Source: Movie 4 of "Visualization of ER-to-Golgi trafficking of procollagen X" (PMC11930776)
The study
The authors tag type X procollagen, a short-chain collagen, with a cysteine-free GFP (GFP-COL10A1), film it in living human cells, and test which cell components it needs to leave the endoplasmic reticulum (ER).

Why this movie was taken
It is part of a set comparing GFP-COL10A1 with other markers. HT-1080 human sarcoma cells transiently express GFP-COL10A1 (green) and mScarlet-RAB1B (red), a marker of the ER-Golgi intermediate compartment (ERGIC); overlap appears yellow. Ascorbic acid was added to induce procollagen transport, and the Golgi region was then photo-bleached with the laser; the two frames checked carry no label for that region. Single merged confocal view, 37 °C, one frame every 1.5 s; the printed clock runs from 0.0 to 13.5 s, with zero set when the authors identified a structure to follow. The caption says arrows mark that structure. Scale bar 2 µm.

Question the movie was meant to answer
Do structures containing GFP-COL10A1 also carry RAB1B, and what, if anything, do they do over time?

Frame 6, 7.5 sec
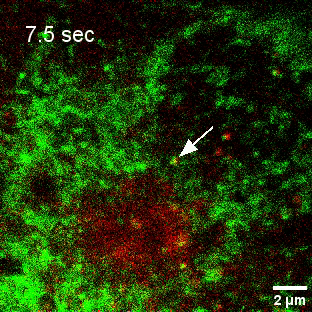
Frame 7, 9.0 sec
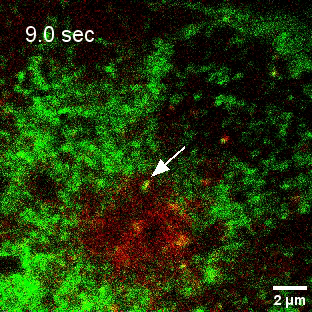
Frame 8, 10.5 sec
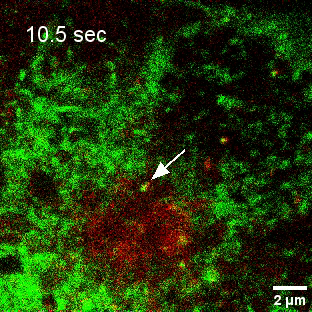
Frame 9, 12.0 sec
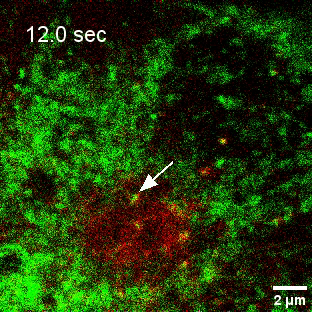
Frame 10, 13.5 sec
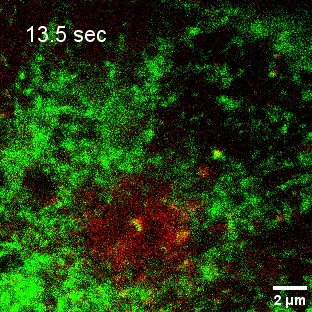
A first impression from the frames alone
Carrier disappears as a pre-existing, stationary double-labelled patch brightens and becomes a curved body. Seen: the carrier holds procollagen X and RAB1B through 12.0 s, then is gone. In the same interval a patch visible at nearly the same place since about 3.0 s becomes much brighter in procollagen and curved, about 0.8 µm long. The notes put its gain at about three quarters of the carrier's signal. Inference: the carrier docked or fused with a standing acceptor membrane instead of founding a new cis element. A curved product would fit incomplete merging or two apposed membranes. RAB1B remains, so fusion, if it happened, came before RAB1B loss. The event fell between frames and only one was captured.

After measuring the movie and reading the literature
A collagen carrier apparently joins a waiting Golgi patch
In one event in one cell, a moving packet of collagen vanishes at the Golgi edge while a faint collagen-containing patch about 1.8 µm away gains roughly 65-80% of the packet's collagen signal and becomes a short curved body; this looks like delivery to a waiting membrane, but fusion was not tested.

Procollagen X leaves the ER in carriers that bear RAB1B, and the authors bleached the Golgi so that arrivals would stand out. What happens to the marked carrier at the end of its run? There is one event, in one cell, between two frames. Fusion, acceptor identity and later fate could not be tested: there is one plane, no cis-Golgi marker and no frame after 13.5 s.

The observation holds. The carrier is at the Golgi edge through 12.0 s and absent from that place at 13.5 s. A faint patch in the RAB1B-rich area, visible since about 1.5-3.0 s, held about 4500-5400 GFP units for six frames, then jumped to 12366. The gain is 65-79% of the carrier's GFP. None of 1080 overlapping steps in the bleached zone, perhaps 200 independent ones, was as large. Drift, saturation and a splice do not explain it. The new body is a 0.94 by 0.46 µm crescent.

The interpretation is only partly supported. Arrival at the standing patch is the simplest account, about 70% likely. In the same interval a second pair, a double-labelled spot and a green blob, became one body with 92-115% of their summed GFP depending on aperture, so addition is measurable, if coarsely.

Several measurements go against a firm reading. That green blob itself appeared within one frame with no followed source, and more spots elsewhere rose strongly in this interval than in the three before. A spot-matching test placed the patch only near the 95th percentile, although it undermeasures a crescent. RAB1B gain runs from 18% to 63% of the carrier with aperture, and the patch's RAB1B had swung as much without an arrival. So 'fusion before RAB1B loss' is untested. GFP and RAB1B peak in opposite halves of the crescent, which suits two adjacent membranes at least as well as fusion. 'Instead of founding a new cis element' goes beyond the data.

It does not repeat in 4 of 4 assessable movies; in movie 5 a standing patch rises and then falls.

The paper reports movement and co-localisation, not a merger. Fig. 4A includes the final frame, but its arrow marks the empty position and partly covers the patch, and the panels appear to skip 12.0 s (by eye). The same group described procollagen IV vesicles merging with a bleached Golgi. What is left as new is one quantified arrival for procollagen X.

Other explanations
1. Docking, contact or optical overlap without fusion (about 45%, included in arrival). For: crescent, separated GFP and RAB1B peaks. Against: nothing decisive; overlap and fusion give the same summed light.
2. Carrier leaves the plane while the patch brightens for another reason, focus or another arrival (about 22%). For: unrelated green blob appears in one frame; five large rises elsewhere in the same interval; patch RAB1B fluctuates by itself; carriers in movies 2 and 3 fade without a partner. Against: GFP step 7 SD above the bleached-zone null, no zone-wide change, and similar size of loss and gain.
3. The curved body is the carrier alone and the patch went out of focus (about 6%). For: gain and carrier similar in size. Against: total 12366 exceeds the carrier's 10102; scan streaking is unlikely at these speeds (inference).
4. Splice, drift, saturation or display artefact (about 2%): tested and not supported, as far as an MP4 allows.

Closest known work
Nearest opened: PMC10511052 (passages), same laboratory, cell line and Golgi bleaching; records procollagen IV vesicles merging with the Golgi, without ERGIC53/RAB1 until they fuse with it. Same: collagen carrier arrival at a bleached Golgi. Differs: other collagen, RAB1-negative carriers, no single-acceptor photometry in the passages read. Left as new: one quantified arrival of a RAB1B-positive procollagen X carrier at one pre-existing patch.
PMC7390636 (passages): live Rab1-dependent cargo carriers; suggests Rab1 may also act in later fusion with the Golgi. Not collagen.
PMC4976911 (passages): live Rab1b puncta moving to the Golgi and overlapping stable structures transiently. A reminder that overlap need not be fusion.
PMC6713163 (passages): review, permanent versus de novo Golgi elements.
PMC10950332 (abstract opening only): yeast ERGIC/Golgi imaging.
Hirata 2022 (procollagen III) did not come up in the search and was not read.

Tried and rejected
Splice or missing frame at 12.0-13.5 s: not supported. Zone-wide brightening or focus jump: not supported in the bleached zone, though individual large rises elsewhere are more frequent in this interval. Spot-matching null: patch only about +2220, near the 95th percentile; replaced by fixed apertures because centring fails on a crescent, and reported as contrary evidence. Box total around carrier and patch: flat in frames 7-10 (22.5-23.0 mean GFP), dominated by background and arrow masking, so not used as proof. Repeat in movies 2, 3, 5, 6: not found.

